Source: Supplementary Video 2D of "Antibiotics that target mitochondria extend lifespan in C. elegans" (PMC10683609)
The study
The authors give adult C. elegans compounds that act on mitochondria or metabolism, alone or combined, and follow survival, body movement, contraction of the pharynx (the muscular feeding organ), autofluorescent age pigment and ATP content.

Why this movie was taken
It is one of four videos (2A to 2D) comparing untreated worms with worms given doxycycline plus azithromycin (1 μM each), vitamin C alone (250 μM), or all three. The caption does not say which group this is; from the order of the groups it is probably the triple combination. Wild-type N2 worms, on solid medium with FUdR (which stops eggs hatching) and heat-killed OP50 bacteria, were filmed after about 14 days of treatment (the methods say 13 days from young adult). Single transmitted-light view on an EVOS imaging system, with no fluorescent marker. Scale bar 200 μm. The frame interval is not stated, and about half of the frames are duplicates.

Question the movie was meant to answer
At this age and under this treatment, how does the worm move its body, and does its pharynx contract, and how actively?

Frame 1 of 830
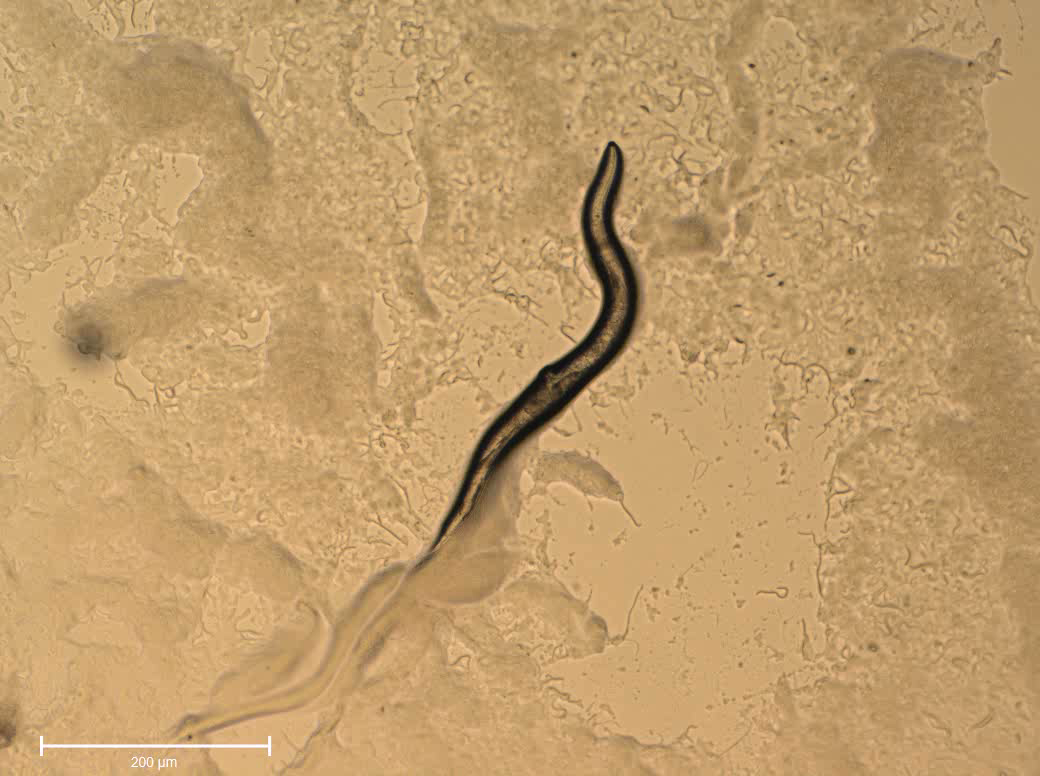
An old adult *C. elegans* lies on the food layer in a shallow S, its body wall holding alternating bends. A worm crawls on its side: cholinergic motor neurons contract body-wall muscle on the dorsal or ventral side, while GABAergic neurons relax the opposite side. Muscle pulls against a pressurised, cuticle-bound body, and waves of bending push it along. The pharynx is a separate muscular pump with its own small nervous system. It draws in bacteria, and the grinder, a set of cuticle teeth in its terminal bulb, crushes them before they enter the intestine.

Both muscles need ATP, and both weaken with age in other studies, pumping often severely by about this age. Doxycycline and azithromycin probably act here by inhibiting mitochondrial ribosomes, and vitamin C by shifting redox state, so the movie asks what activity remains.

The rounded upper end is probably the head and the finely tapered end the tail. A small mid-body bump fits the vulva. The body looks intact and continuous, and its smooth bends suggest retained muscle tone, but one frame cannot show movement. A furrow beyond the tail may be a crawling track. Dark refractile edges hide the sides of the pharynx, but a small dark speck in the midline of the neck, roughly a sixth of the body length from the nose, is placed where the grinder should be. By the scale bar the worm is only about 0.4 mm long, short for an adult, so the calibration may be off.

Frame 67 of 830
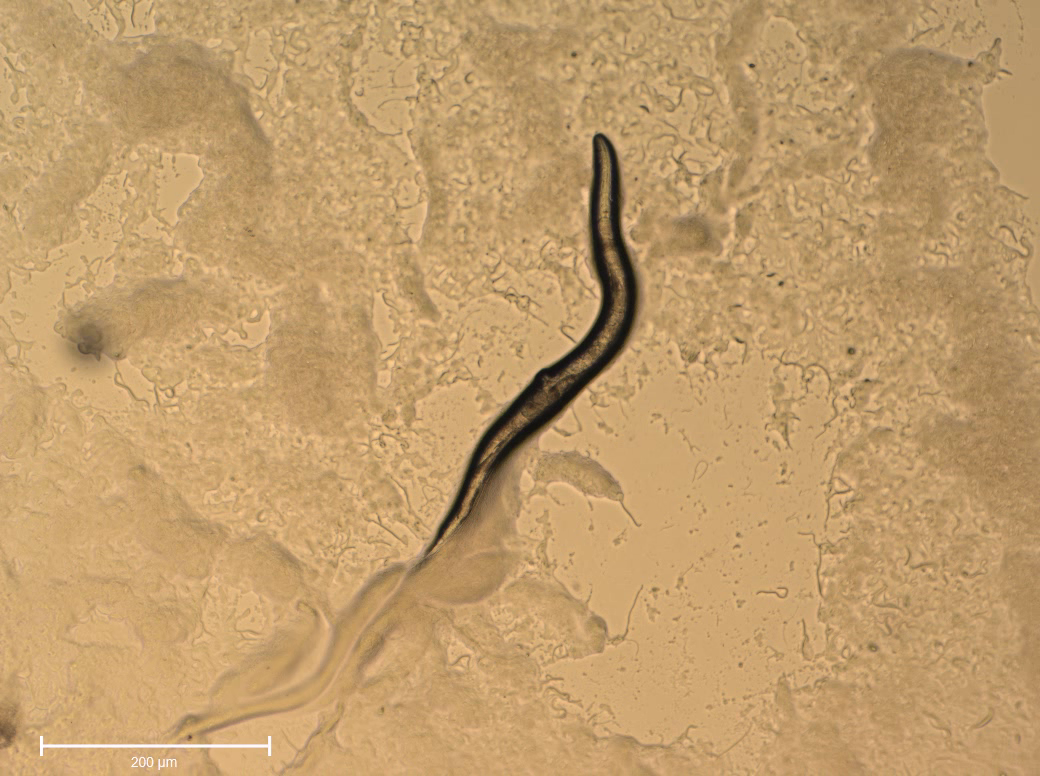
The worm is alive, feeding and swinging its head while the rest of the body stays almost in place. The head first bends further away from the vulva side, which is dorsal if the bump is the vulva, and then sweeps back past its starting position toward the ventral side. The neck bend flattens as it does so. Dorsal neck muscle probably shortens first, then relaxes as ventral muscle takes over, driven by nerve-ring motor neurons such as SMD and RMD. These head circuits can act separately from the ventral-cord neurons that drive crawling.

The mid-body bend hardly changes and the vulva and tail slip only about 4 µm tailward, so no wave travels backward to produce thrust. This looks like local searching or foraging. In other ageing studies, head movement often outlasts crawling, but a worm that has merely paused would look the same.

The dark speck in the neck is the grinder: it jumps back and forth by a few micrometres about every five to six frames, while the tissue behind it stays still. Terminal-bulb muscle is therefore contracting rhythmically, roughly a dozen strokes here, which also confirms this end as the head. With about half the frames duplicated, each stroke is caught in only two or three distinct images, so its shape is not resolved and faster strokes could be missed. Opening of the front pharynx cannot be seen.

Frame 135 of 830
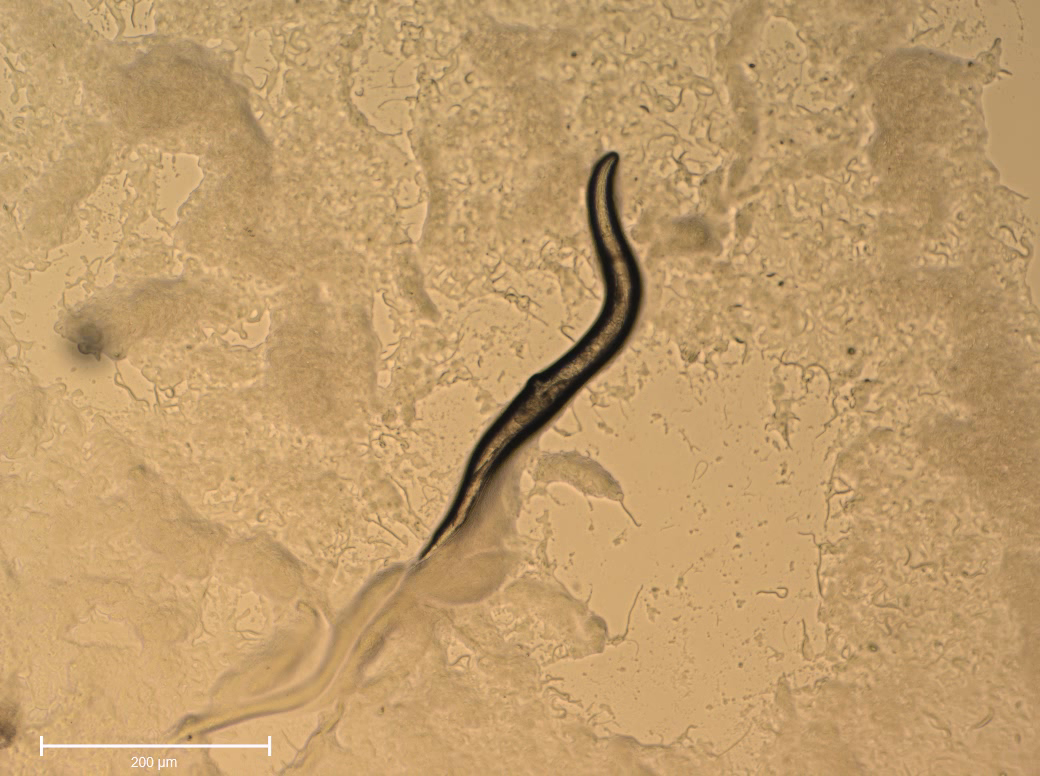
The worm reverses its head swing, then draws its body slightly backward. From its ventral tilt (if the bump is the vulva), the head straightens, pauses, and late in the interval hooks quickly toward the dorsal side. Dorsal head muscle is probably contracting while its ventral partner relaxes, so the opposing muscle groups still alternate and can produce a sharp bend.

The rest of the body moves too: the vulva bump and tail slide roughly 8 µm tailward by the scale bar, slowly at first and fastest as the head hooks, while nearby food stays fixed. This could be the start of a reversal, which in other studies is driven by AVA command neurons and A-type motor neurons, or passive recoil from the head bend. The mid-body bend stays over the same patch of food while the body slides through it, and no new wave arises, so the frames cannot separate these.

The grinder keeps stroking about every five frames, before and after the slip, so pumping does not wait for the body to be still.

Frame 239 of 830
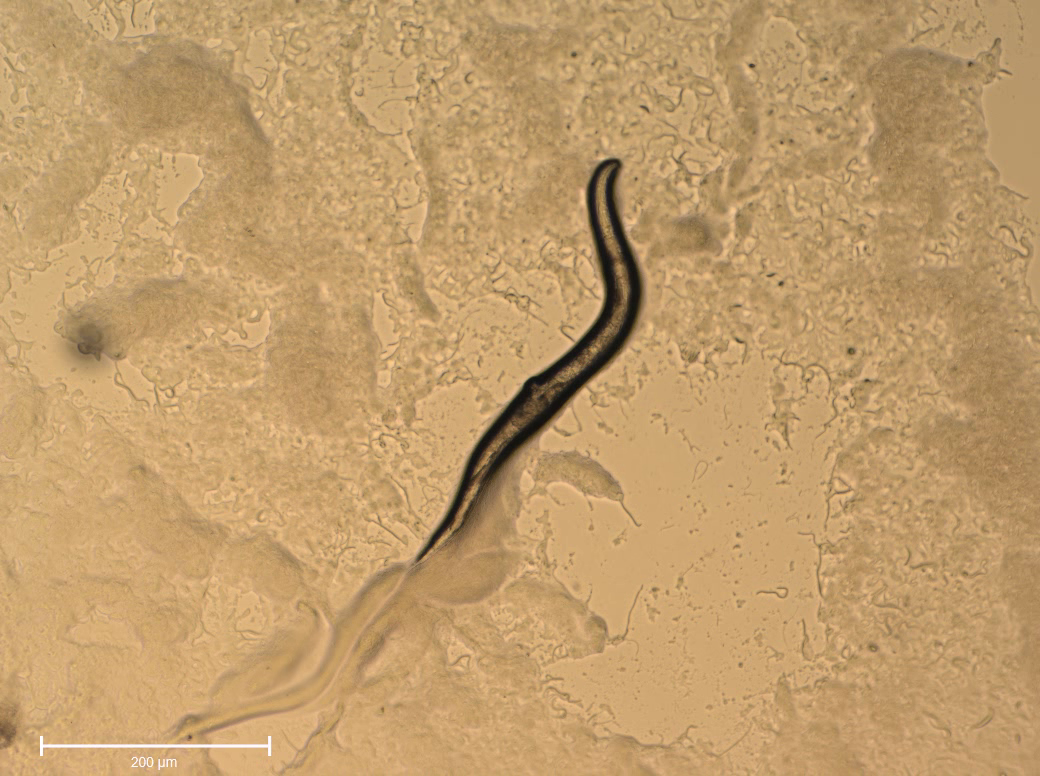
The worm completes another head swing, but the slight backward slide does not develop into a reversal. Taking the bump side as ventral, the head straightens from its dorsal hook, sweeps ventrally and lingers there. It then extends and snaps back into a dorsal hook of similar depth, the return taking a little over half as many frames as the outward sweep. This repeats the earlier slow-then-quick pattern, so dorsal and ventral head muscles still take turns, and the dorsal burst probably reflects a stronger or more synchronous drive from head motor neurons.

The vulva bump and tail shift by only a few micrometres, early on, and the main mid-body bend keeps its shape. No wave passes from the neck into the trunk. This weakens the reversal reading of the previous slide and favours recoil or a small postural adjustment. The trunk may be paused, poorly driven or held by friction; the head swings cannot separate these.

The pharynx goes on pumping through the whole swing, and its rhythm tightens slightly, to about one grinder stroke every five frames.

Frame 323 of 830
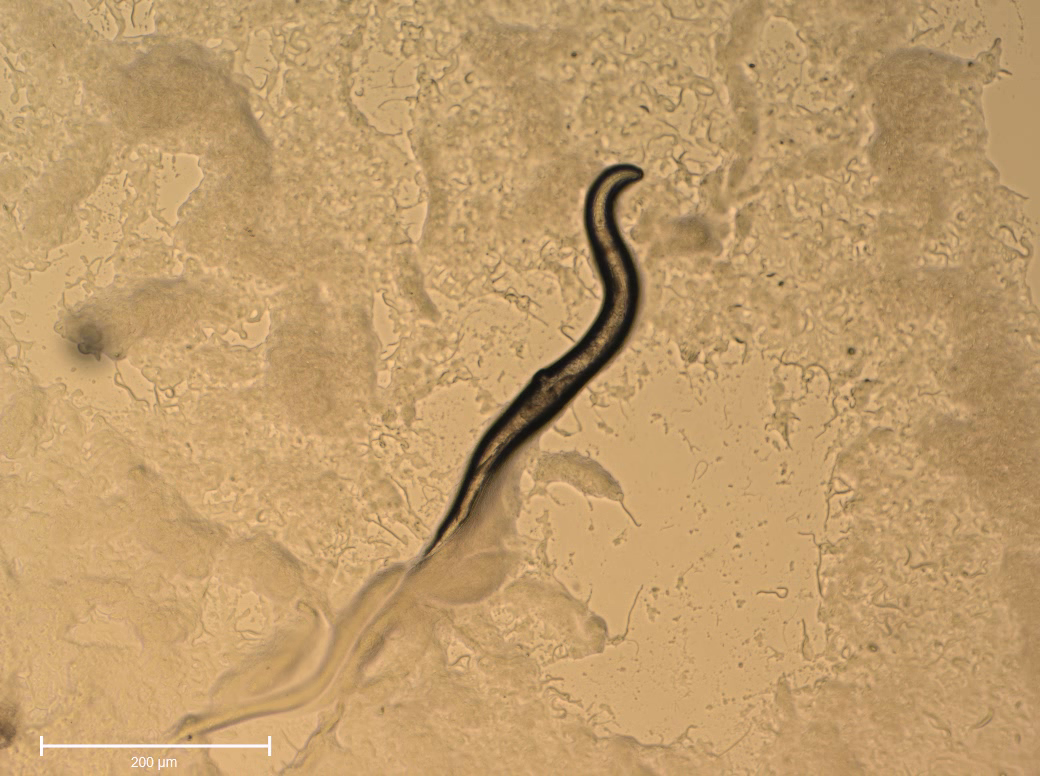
The worm now pulls its rear forward as its head curls into the deepest dorsal hook so far, taking the bump side as ventral. The head first straightens quickly, without crossing to a clear ventral bend, then curls back dorsally over a much longer interval. Dorsal head muscle probably shortens progressively while its ventral partner relaxes. This reverses the earlier slow-out, quick-return timing, so a consistently stronger dorsal burst is no longer a good explanation.

The vulva bump and tail slip about 10 µm headward by the scale bar, much of it late, as the hook completes, while nearby food stays put. The neck bend deepens and reaches slightly further back. This could be the start of a forward wave, which in other studies is driven by B-type motor neurons, or the head curl simply drawing the trunk along. The mid-body bend barely changes, so sustained crawling is not yet shown.

The grinder is harder to follow as the neck curls, but it keeps its stroke of roughly every five frames, so pumping and head bending run side by side.

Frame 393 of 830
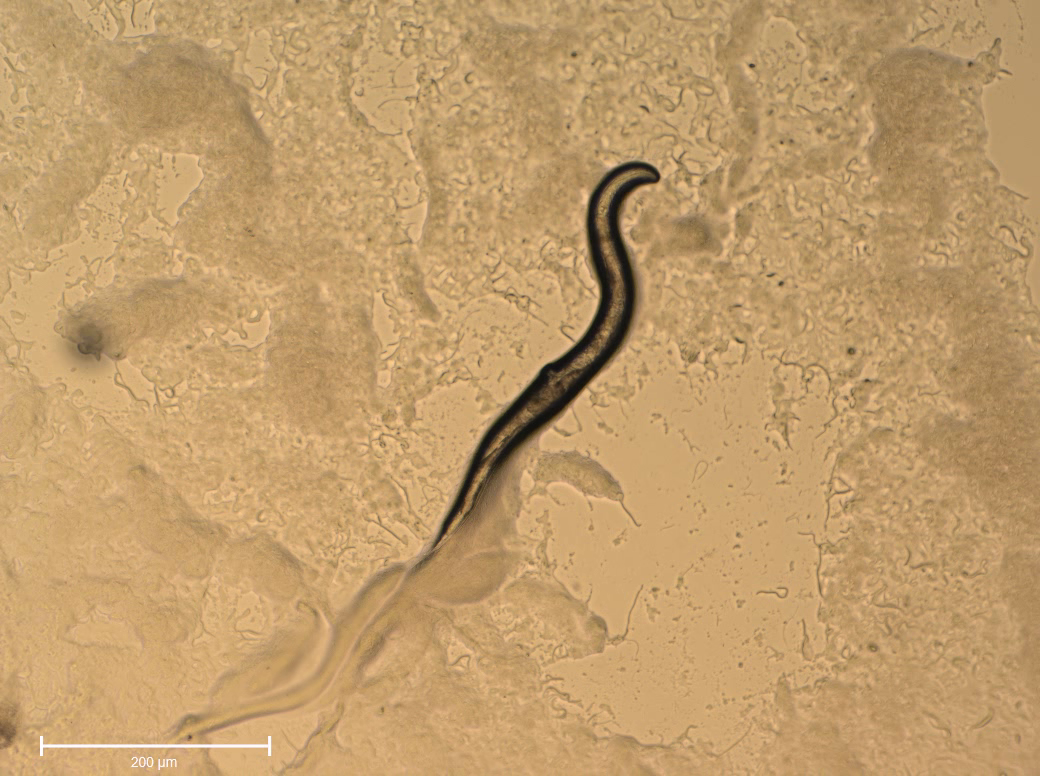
The worm now swings its head twice in quick succession and edges forward again, so the earlier headward slip was not an isolated twitch. Taking the bump side as ventral, the head partly uncurls and re-hooks dorsally, then extends further before curling into another deep hook. It never reaches a clear ventral bend. Dorsal neck muscle probably relaxes and shortens again with each cycle, giving a dorsally biased rhythm. In the larger swing, the outward and return strokes take similar times.

The vulva bump and tail advance roughly 8 µm by the scale bar, mostly during the first swing, while the second adds almost nothing. The bump moves closer to the mid-body bend, while that bend stays nearly fixed over the food. The bend therefore shifts slightly tailward along the body, as expected in forward crawling. This modestly favours weak B-type motor-neuron drive, but head-driven pulling of a compliant trunk remains possible.

Progress is slow, yet the grinder keeps beating at its earlier pace, so feeding activity does not depend on how far the worm gets.

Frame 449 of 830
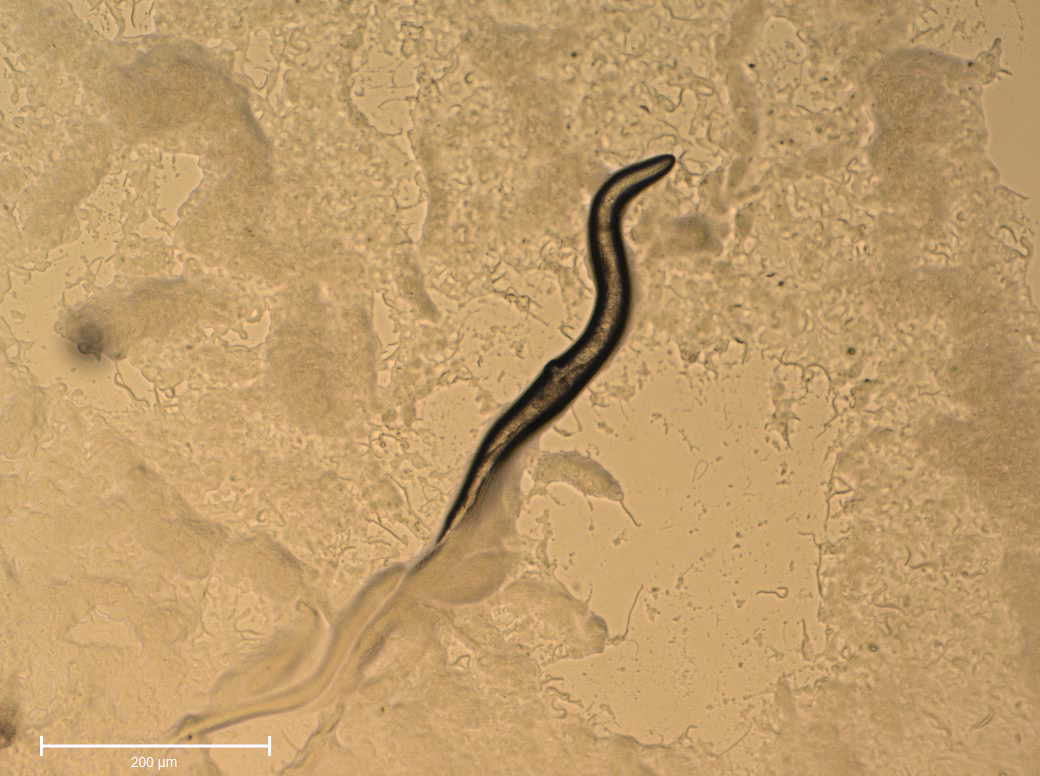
The worm tightens its dorsal head hook to the deepest of the movie so far, then releases it in two steps, taking the bump side as ventral. The head uncurls quickly, pauses with perhaps a slight re-curl, then extends until its front is nearly straight. Dorsal muscle near the nose probably relaxes while ventral muscle shortens or takes up tension. The uneven release suggests that head motor drive arrives in bursts.

The neck stays bent dorsally after the nose straightens, so the strongest bend now lies further behind the tip. This fits a dorsal bend starting to pass backward into the neck, as in forward crawling. However, the neck may simply have kept its bend while the front of the head let go.

The vulva bump and tail creep about 5 µm headward while the hook tightens, and stop once it releases. The mid-body bend barely changes. This timing again links trunk movement to head curling, little propulsion reaches the trunk, and sustained crawling remains unproven.

The grinder keeps stroking even inside this tightly bent neck, although the bend makes single strokes harder to count.

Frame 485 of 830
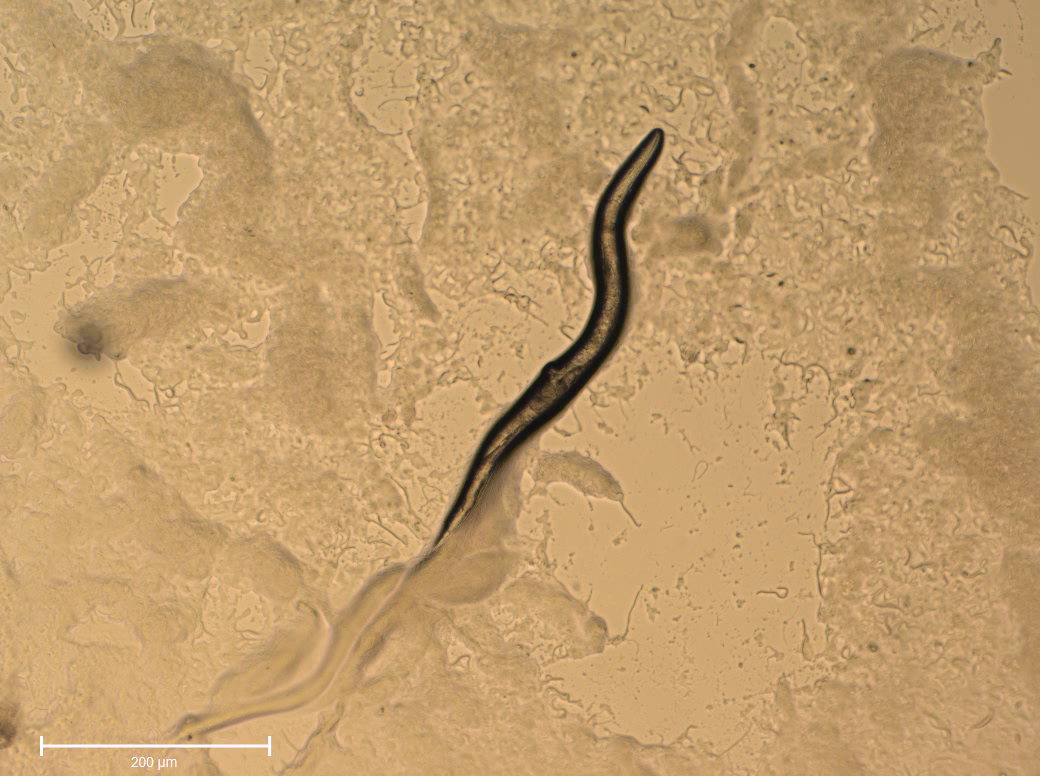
The worm continues to release its dorsal head hook, still in steps, taking the bump side as ventral. The head uncurls quickly at first, slows, re-curls very slightly, then extends again until it points almost straight ahead. Dorsal neck muscle is probably relaxing in stages while ventral muscle takes up tension, so the burst-like pattern of head drive persists.

The neck bend that outlasted the nose moves about 20 µm further back along the neck, but loses nearly half its sharpness on the way and does not enter the trunk. A bend passing backward is what a forward crawling wave would do, yet this one fades as it goes, so either the drive behind it is weak or the neck is simply letting go from front to back.

As the head extends, the vulva bump slips 2–3 µm tailward, whereas it slid headward during earlier hooks. This small exchange fits a trunk pulled and released by the head better than independent B-type motor-neuron drive. A faint crossband in the neck lies about 30 µm behind the beating grinder, so it is probably in the front of the intestine rather than the pharynx. Grinder strokes continue about every five frames.

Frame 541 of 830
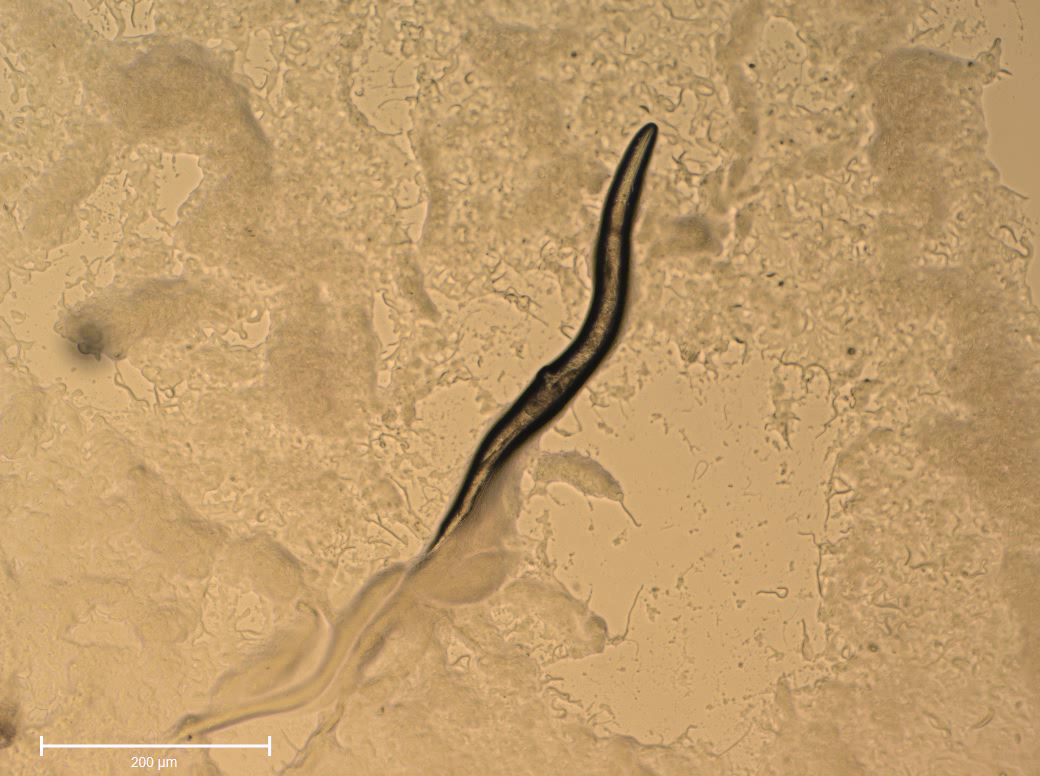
The worm keeps opening its dorsal neck bend, and this straightening seems to push its two ends apart. Taking the bump side as ventral, the nose drifts slightly ventrally and forward while the neck shifts dorsally, leaving only a shallow curve. Dorsal neck muscle is probably still relaxing as ventral muscle takes up tension. The motion is slow, without the large bursts seen earlier, so motor drive may be weaker or elastic recoil may be doing more of the work.

The vulva bump and tail slip roughly 5–7 µm tailward by the scale bar, more clearly than before, while the mid-body bend stays over the same food. This strengthens the view that the neck mechanically pulls and pushes a compliant trunk. Weak A-type motor-neuron drive could add to it, but no reversal wave is visible.

The straighter neck shows the feeding organ better. The grinder strokes about every five frames, and an arched boundary just behind it probably marks where the terminal bulb meets the intestine. The crossband further back persists as the bend opens, so it is an internal landmark of the front intestine, perhaps a junction between rings of gut cells, rather than a bending crease.

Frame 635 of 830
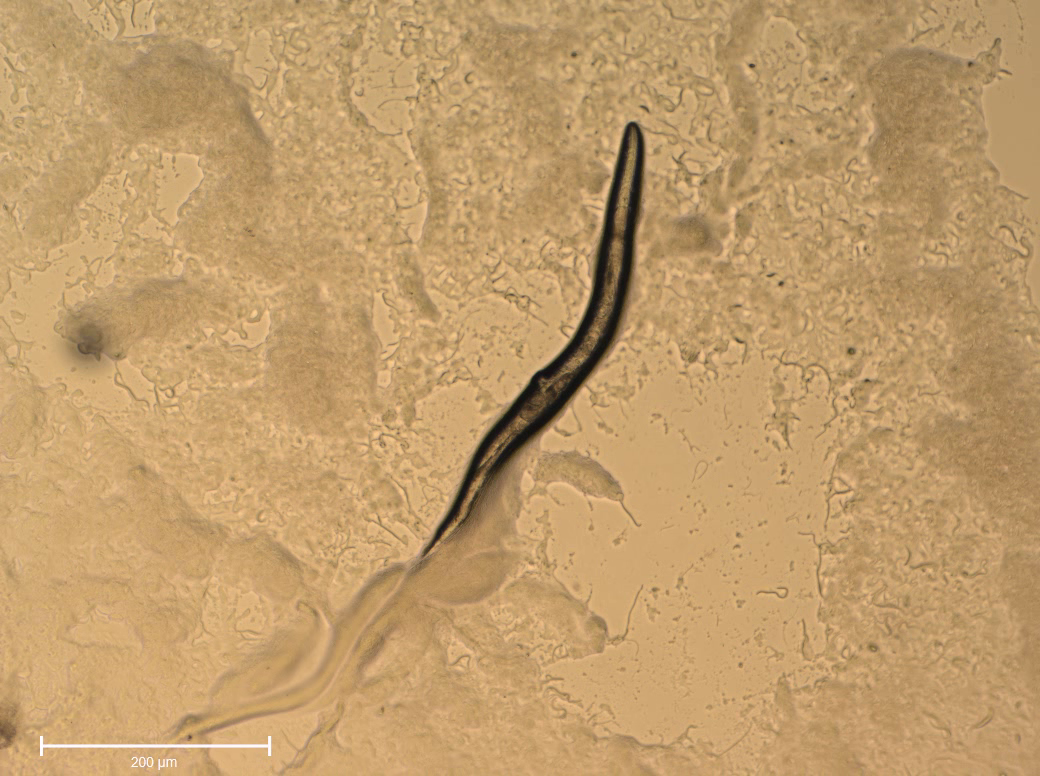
The worm's head resumes small, repeated swings while the trunk keeps inching tailward. Taking the bump side as ventral, the nose eases straighter, re-hooks slightly to the dorsal side, then flicks ventrally. It re-curls more slowly, then flicks again until the front is nearly straight. Dorsal neck muscle probably shortens gradually, then releases quickly as ventral muscle takes over. Alternating head motor drive has therefore not faded, contrary to the suggestion in the last note.

The vulva bump and tail slip roughly another 5–7 µm tailward by the scale bar, and the neck crossband moves back a similar distance. The nose gains almost no ground forward. The trunk does not visibly slide headward with either re-hook, so these shallow curls pull it less than the deep hooks did. Neck straightening can still contribute, but the continued slip makes a weak backward drive through A-type motor neurons somewhat more plausible. Slow elastic recoil remains possible, since no wave travels along the trunk.

Pumping is now at its clearest: the grinder strokes once per roughly 4.8 frames, about 20 times in this interval, with no visible pause. Even, uninterrupted strokes mean the pharyngeal muscle still relaxes fully enough to fire each time.

